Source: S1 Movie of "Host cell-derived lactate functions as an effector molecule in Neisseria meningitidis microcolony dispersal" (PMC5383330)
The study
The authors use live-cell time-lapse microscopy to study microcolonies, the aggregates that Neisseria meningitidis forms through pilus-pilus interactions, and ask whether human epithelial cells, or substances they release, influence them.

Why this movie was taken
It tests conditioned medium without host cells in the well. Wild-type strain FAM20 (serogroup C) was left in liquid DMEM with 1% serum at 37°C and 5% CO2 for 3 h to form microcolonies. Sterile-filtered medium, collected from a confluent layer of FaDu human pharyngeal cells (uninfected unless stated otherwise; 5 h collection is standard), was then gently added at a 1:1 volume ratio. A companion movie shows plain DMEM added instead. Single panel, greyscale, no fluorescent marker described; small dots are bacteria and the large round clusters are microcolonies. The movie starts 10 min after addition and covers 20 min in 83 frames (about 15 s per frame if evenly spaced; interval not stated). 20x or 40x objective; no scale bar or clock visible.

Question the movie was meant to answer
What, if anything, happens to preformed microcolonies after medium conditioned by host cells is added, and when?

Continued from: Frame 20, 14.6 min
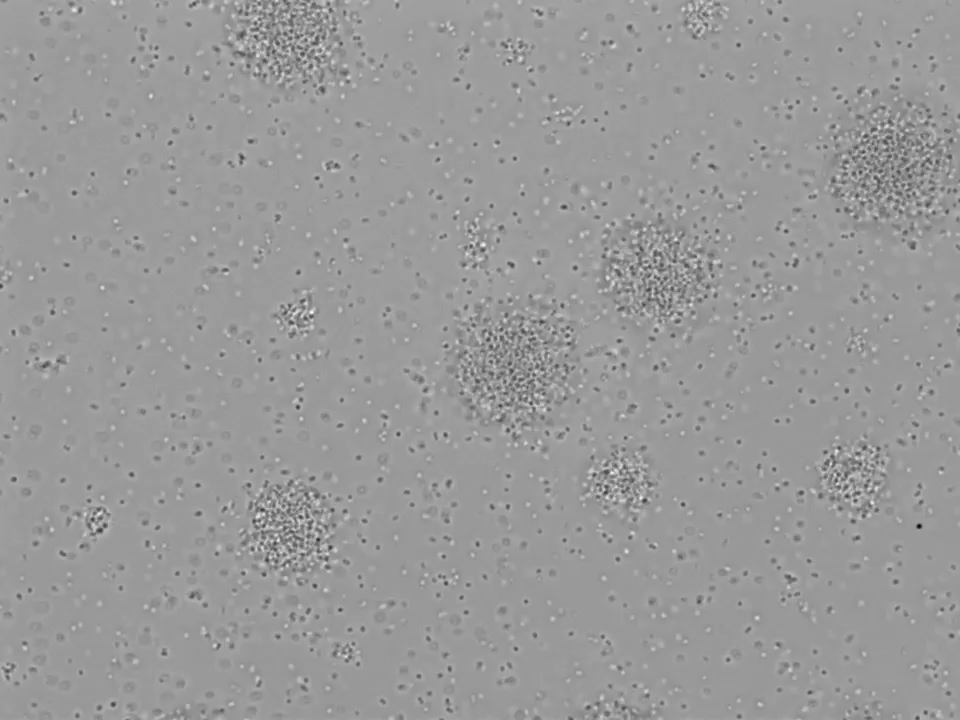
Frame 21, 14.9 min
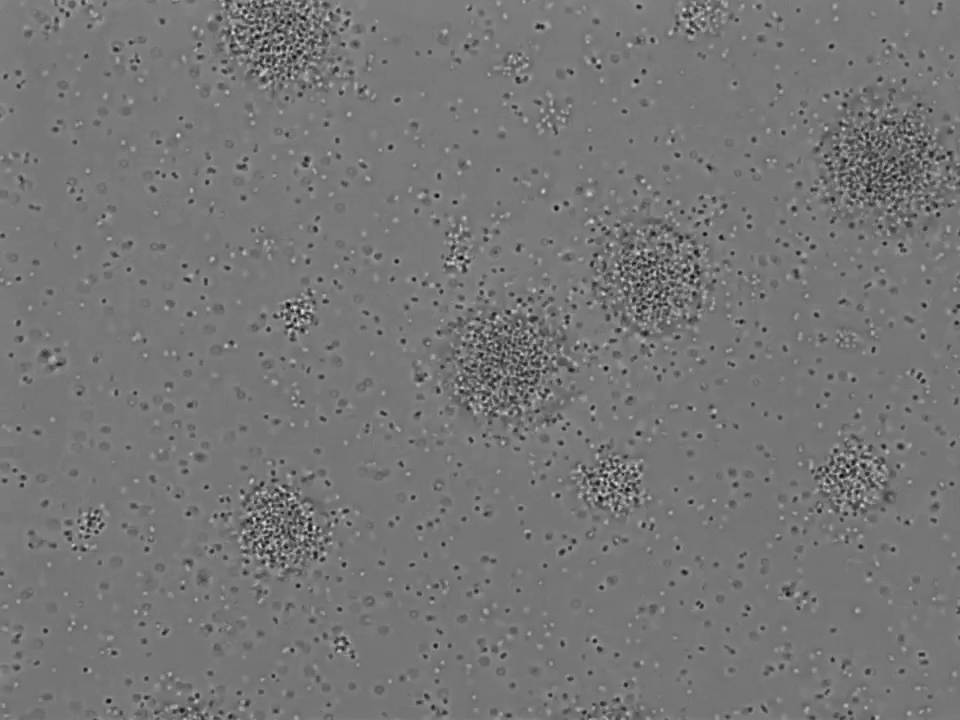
The large microcolonies have probably begun to loosen at their surfaces. They keep crowded cores but have a fringe of sparser cells, clearest around the largest aggregate and along the upper side of the central microcolony's neighbour. Free bacteria have regained contrast, so the poor contrast at 14.6 min cannot explain this fringe. Around the central microcolony and its upper neighbour it now reaches farther than at any earlier time, and the area of the field crowded with cells has grown by about a third since 13.9 min. The largest aggregate drifting into view adds to that area, and a changed focal height could contribute. Surface cells held by few pili would be the first to go if pilus-pilus bonds are weakening, although no cells can be followed leaving.

The medium-sized aggregates do not yet show it: the nearer one has a tight rim, and the farther one is slightly ragged, as it has been before. Most aggregates drift a little in the same direction, probably with weak flow. The response is a fraying of large aggregates so far, not a break-up.

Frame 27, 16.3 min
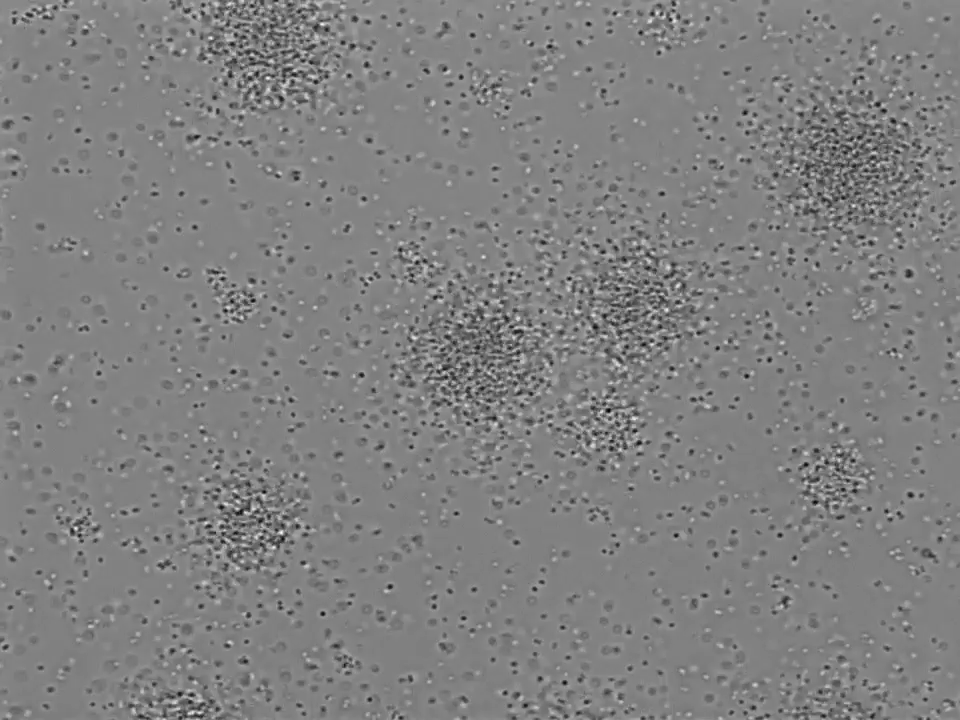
The larger microcolonies are now clearly loosening from the outside. Between 14.9 and 16.3 min, the central microcolony, its upper neighbour and the largest aggregate gain broader fringes of separated cells, until their crowded cores grade into the medium without a sharp edge. The crowded part of the field grows by more than half, and about a quarter more separate cells can be made out. The fringe persists through sharp frames and as the clusters drift, so focus or turning is now a poor explanation, although settling could contribute. The stretched cells at 16.3 min are again probably motion smear.

Surface cells are probably losing pilus-pilus bonds faster than they re-form them, while cells deeper inside remain held by more neighbours. A soluble factor in the conditioned medium could shift that balance by altering pilus extension, retraction or adhesiveness, but this movie cannot say which. The smaller aggregates survive with looser outlines.

The nearer medium-sized aggregate drifts toward the upper neighbour, closing more than a third of the distance between them, while that neighbour and the central microcolony stay about as far apart as before. Local flow is the likely cause. Cells now crowding between the two large aggregates therefore probably came from their widening fringes.

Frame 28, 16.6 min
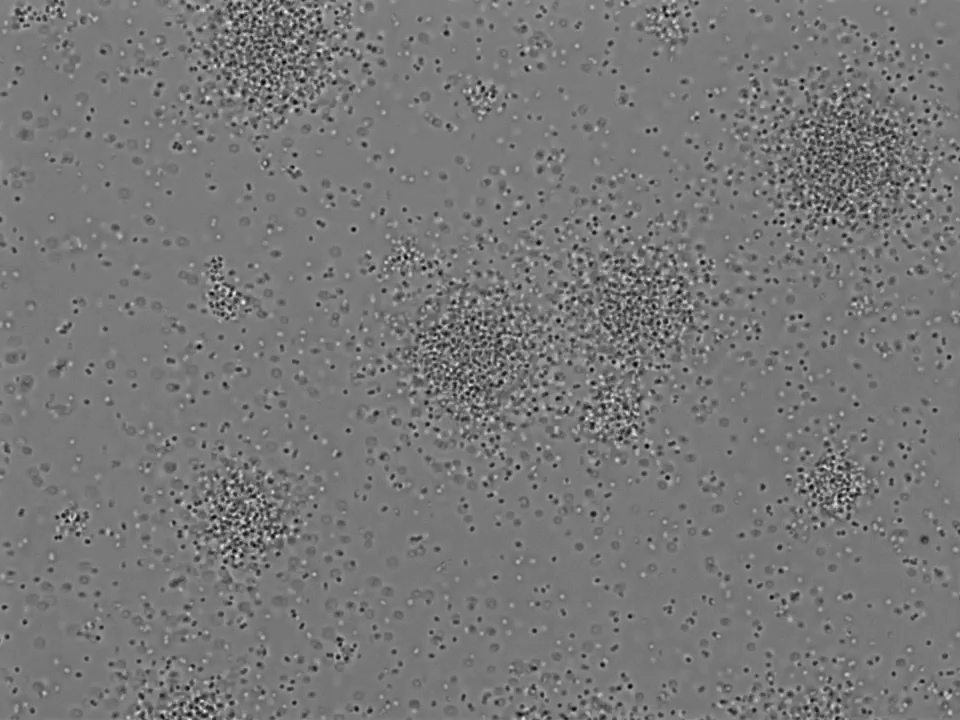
The large microcolonies are still loosening at their surfaces, and the fringe is now easier to trust. At 16.6 min the cells are round again rather than smeared, yet the central microcolony, its upper neighbour and the largest aggregate keep crowded cores that thin gradually into separate cells. Smear therefore did not create the fringe at 16.3 min, although settling or focal height could still widen it. The cores remain, so inner cells probably still have enough pilus partners to hold them.

The nearer medium-sized aggregate has moved up against the upper neighbour, and scattered cells now fill much of the gap between them and the central microcolony. Their cores stay distinct, so this is overlap of loose margins or first contact, not fusion. Flow probably brought them together, though new pilus bonds could form there.

The farther medium-sized aggregate and the broader one on the opposite side keep compact cores, but loose cells now lie around both, so fraying is not confined to the largest aggregates. A tiny cluster on that opposite side stays compact. Individual cells still cannot be followed leaving.

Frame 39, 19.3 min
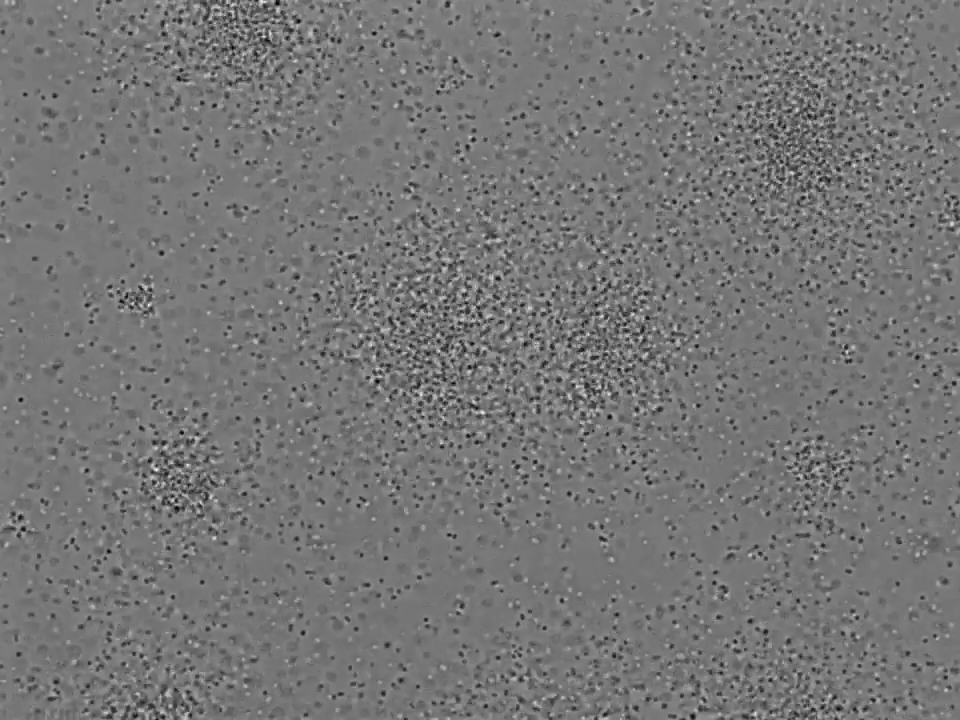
The microcolonies are now dispersing: cells spread out of several aggregates faster than pili can hold or recapture them. From 16.6 to 19.3 min, the halo around the largest aggregate widens steadily while its dense core narrows. The central microcolony and its upper neighbour thin until their halos merge, and free cells crowd the medium between the large aggregates. Over a third more separate cells can now be made out. Division is too slow to explain this in under three minutes, and focus or settling alone is an unlikely cause of shrinking cores.

Loss is gradual and mostly from the outside in, as expected if surface cells lose their few pilus bonds first. Meningococci do not swim, so freed cells probably spread by Brownian motion and weak flow.

The nearer medium-sized aggregate loses its separate outline as it blends into the loosening upper neighbour. In the plain DMEM movie, by contrast, touching microcolonies fuse and round up within about a minute. The farther medium-sized aggregate becomes open and sparse, and the broader one on the opposite side frays around a smaller core, while the tiny cluster near it persists. At the same times in plain DMEM the microcolonies stay dense, so the conditioned medium, not the act of adding liquid, probably drives this.

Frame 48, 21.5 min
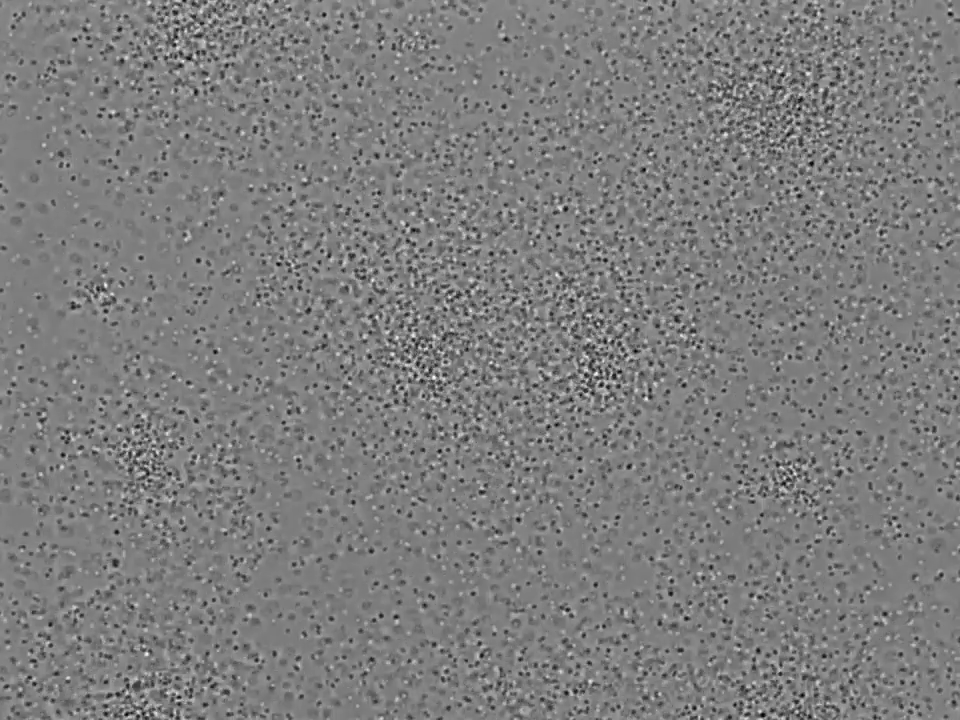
The microcolonies are continuing to disperse, leaving only remnants of their cores. From 19.3 to 21.5 min, the two central aggregates thin gradually, without a sudden burst, until each keeps only a small knot of crowded cells within a broad shared cloud. The largest aggregate's core also becomes sparser, while single cells and pairs fill the medium between it and the central pair. Weak flow and settling probably help Brownian motion spread them.

The freed cells lie close together yet form no obvious new aggregates. Mechanical breakup alone should leave cells sticky enough to rejoin, so they have probably lost pilus-pilus adhesiveness, or retract pili faster than they rebind. The movie cannot distinguish these.

The small cluster that had persisted beside the central pair now looks sparser too, so it was probably delayed rather than resistant. On the opposite side, a smaller but tighter knot remains of the aggregate that had opened, suggesting that some bonds still hold.

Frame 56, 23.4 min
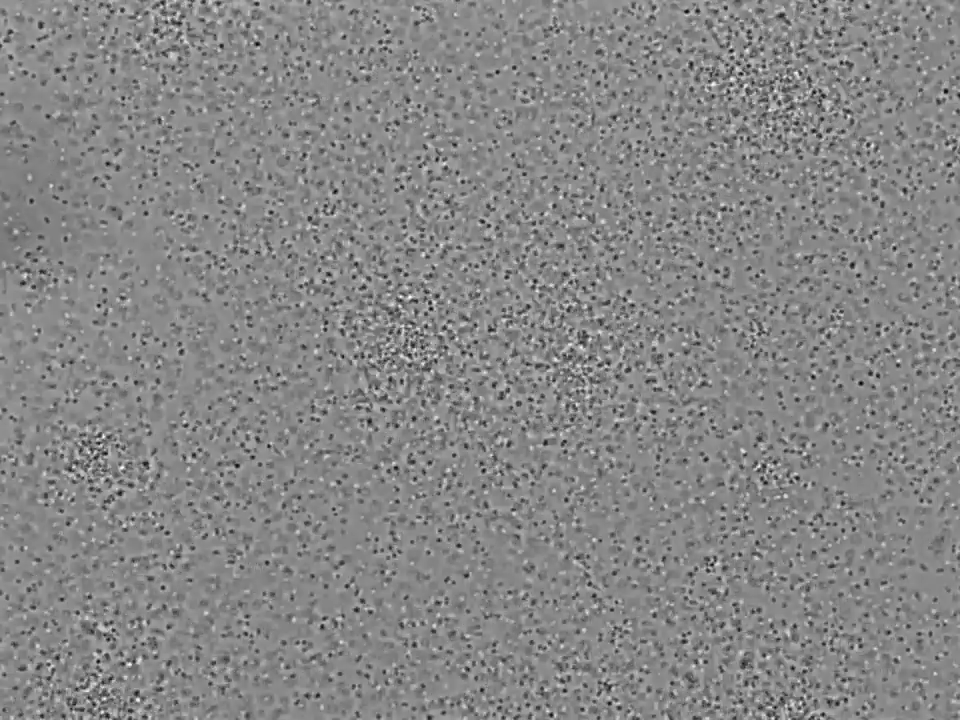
The meningococci are now mixing through the medium as the last cores thin. Between 21.5 and 23.4 min, the two central remnants become steadily sparser and their shared cloud flattens, while single cells and pairs fill spaces that were nearly empty, so density evens out across the field. This gradual spread fits Brownian motion plus weak flow acting on cells that rarely re-stick; despite frequent close approaches, no new microcolony forms. The largest aggregate also thins but keeps a crowded patch.

The knot that looked tight at 21.5 min now holds only a few loosely grouped cells, so its remaining bonds were short-lived. Conversely, the small cluster on the opposite side, which I called delayed rather than resistant, has lost much of its fringe but keeps a compact core as it drifts, so that judgement was premature. A tiny cluster near it also survives until late, then loosens. Some cells therefore probably retain enough pilus contacts, or respond later.

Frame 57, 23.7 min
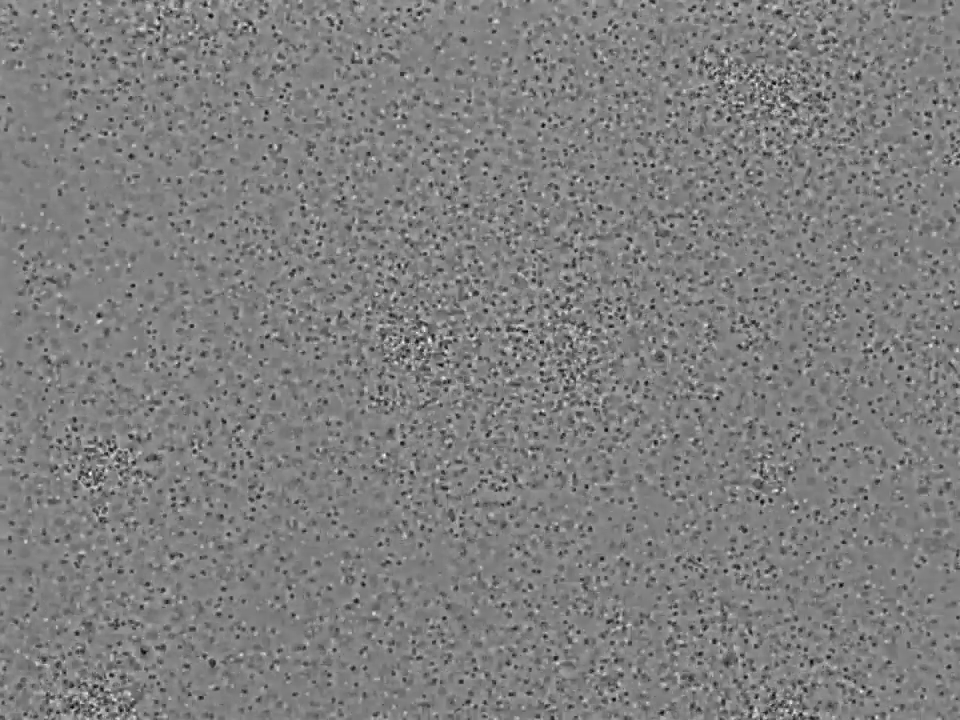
The meningococci remain largely dispersed, and little changes over these 15 seconds or so. The two central remnants still show as slightly crowded patches within their shared cloud and lie a little closer together, but the cells between them stay separate. Weak flow, or cells shifting within a loose cloud, explains this better than renewed pilus attraction. The largest aggregate also keeps its crowded patch, so its last cells are probably still held by some pilus contacts, or simply have not yet drifted apart.

On the opposite side, the small cluster that had kept a compact core looks more open, and the tiny one near it is now only a sparse group. This could be late loss of pilus bonds, but similar openings reversed earlier, so one frame cannot settle it. Free cells still lie close together without forming a new microcolony, which again fits poor re-adhesion.

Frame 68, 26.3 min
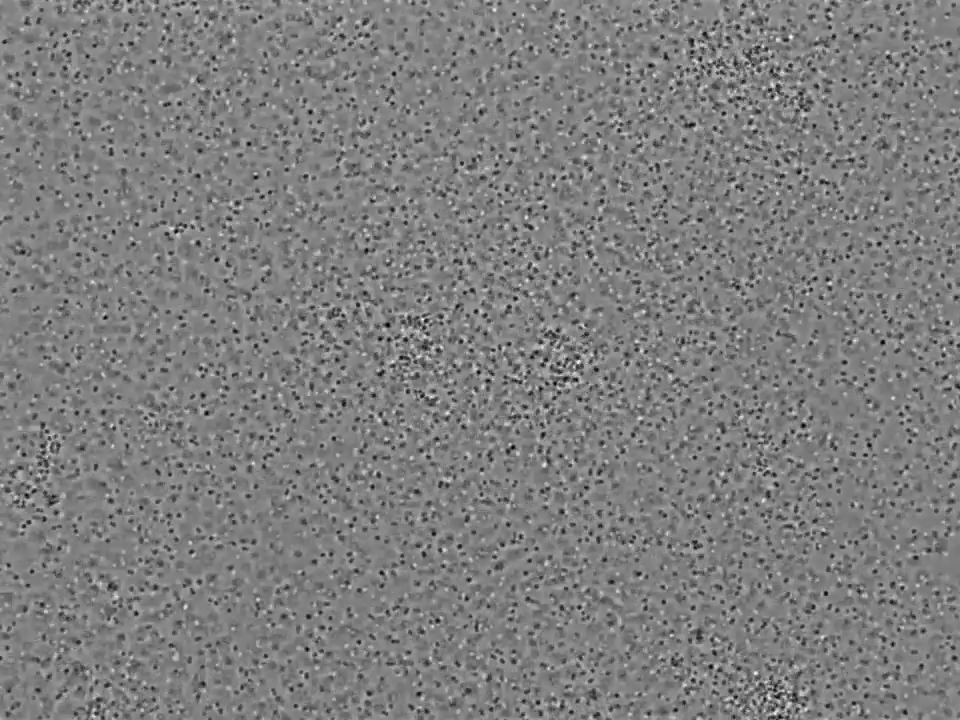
The meningococci keep mixing toward an even suspension, while a few small groups still hold together. From 23.7 to 26.3 min, single cells and pairs fill areas that had been sparse and the shared cloud around the two central remnants thins. The remnants stand out as separate small knots, clearest from about 25.1 to 25.9 min and slightly looser afterwards. Because they outlast the cloud around them, their cells are probably still joined by some pilus contacts, which makes my suggestion of cells that simply had not drifted apart less likely here. Settling onto the bottom could also keep them in place.

The crowded patch of the largest aggregate becomes sparser and more uneven, and a cluster on the opposite side opens as it drifts toward the field's edge. Another cluster, drifting further into view, remains crowded, so dispersal is still uneven. Free cells pass close together without building a new microcolony, consistent with continuing poor re-adhesion.

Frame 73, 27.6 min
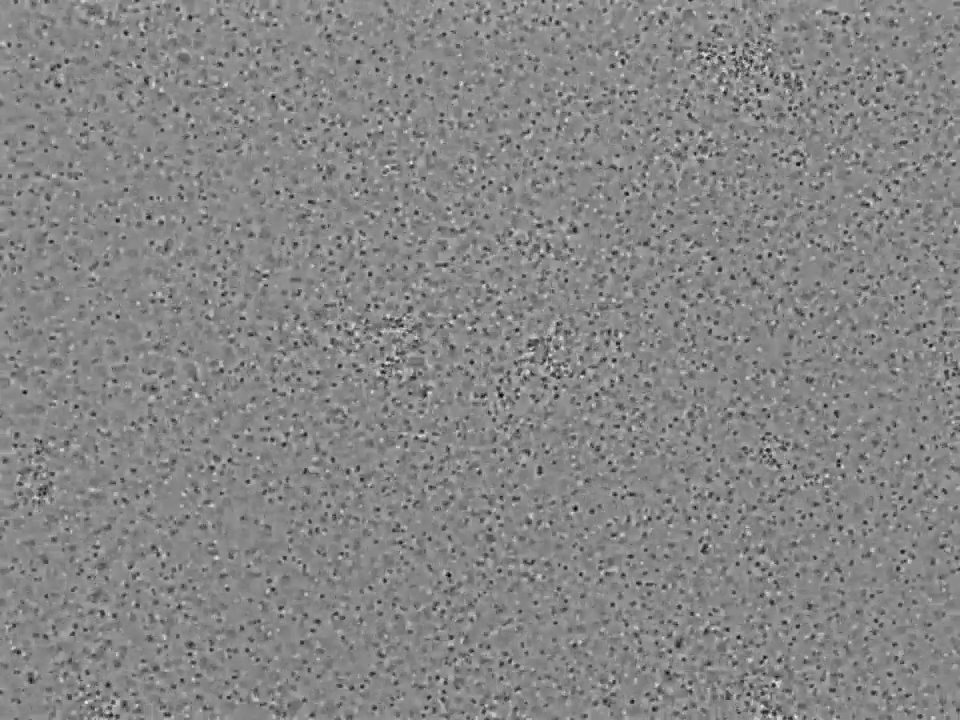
The meningococci are now mostly a mixed suspension, and dispersal has slowed to gradual erosion of the last groups. The two central remnants persist from 26.3 to 27.6 min as small, loose knots in nearly the same place. Their outlines open and close from moment to moment, and each ends only slightly sparser. Some cells are therefore probably still linked by a few pilus contacts, or have settled on the bottom where they spread slowly.

The cluster I described as still crowded at 26.3 min shows fewer close-packed cells at 27.6 min. Free cells lose contrast at the same time and the cluster lies at the edge of the field, so this may be focus as much as loss of bonds, and one such opening cannot show that it is coming apart. The largest aggregate is reduced to a small uneven patch, with a looser clump of cells on its flank.

Single cells and pairs surround these remnants, yet neither enlarge them nor start new microcolonies, so poor re-adhesion still looks more likely than a brief mechanical disturbance.

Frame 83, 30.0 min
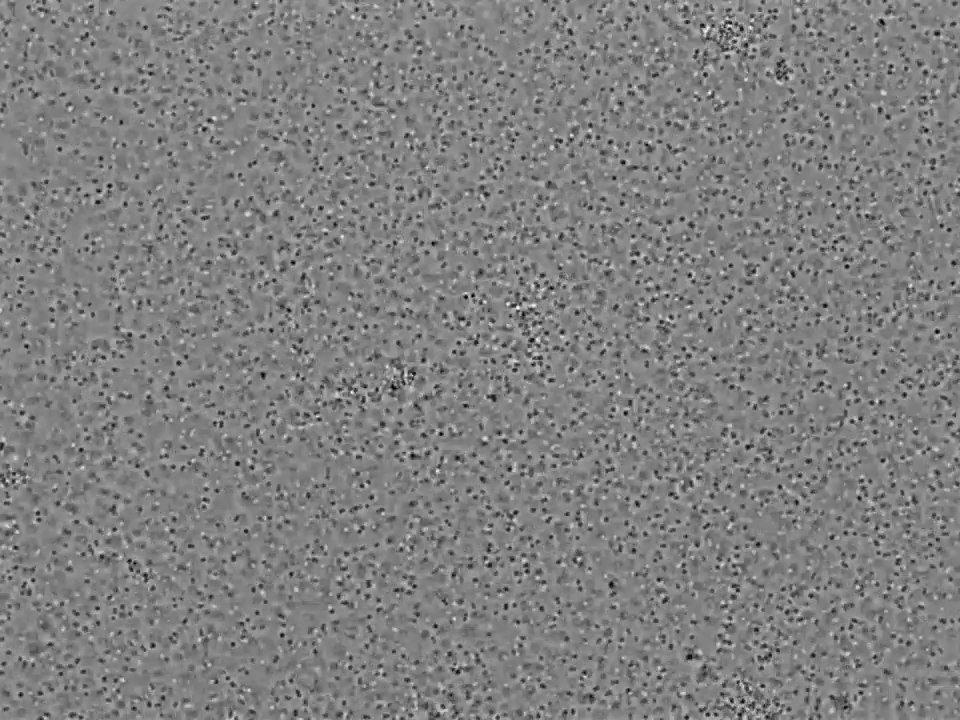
The meningococci end the movie mostly as a mixed suspension, with a few adhesive remnants. From 27.6 to 30.0 min the two central remnants shrink to small patches and shift in opposite directions across the line joining them. My suggestion that they were held on the bottom is therefore less likely; local flow probably carries them while a few pilus contacts hold.

The cluster at the field's edge shows a crowded knot again. On the flank of the largest aggregate's remnant, the looser clump present at 27.6 min draws into a compact small group by about 28.5 min and persists as it drifts. It is therefore probably a leftover piece of that microcolony, whose cells still hold or pull on each other by pili, not free cells gathering anew. Free cells build no new large microcolony.

Overall, the microcolonies stayed cohesive until about 14 min after addition, then frayed and dispersed from the outside in. Release was largely complete by about 22 min, and mixing then evened out the cells. Microcolonies in the plain DMEM movie stay dense for the same 20 min, so pipetting, dilution and fresh medium do not explain this. A change in pilus-mediated adhesion in response to the FaDu-conditioned medium does, although neither movie identifies the active substance.

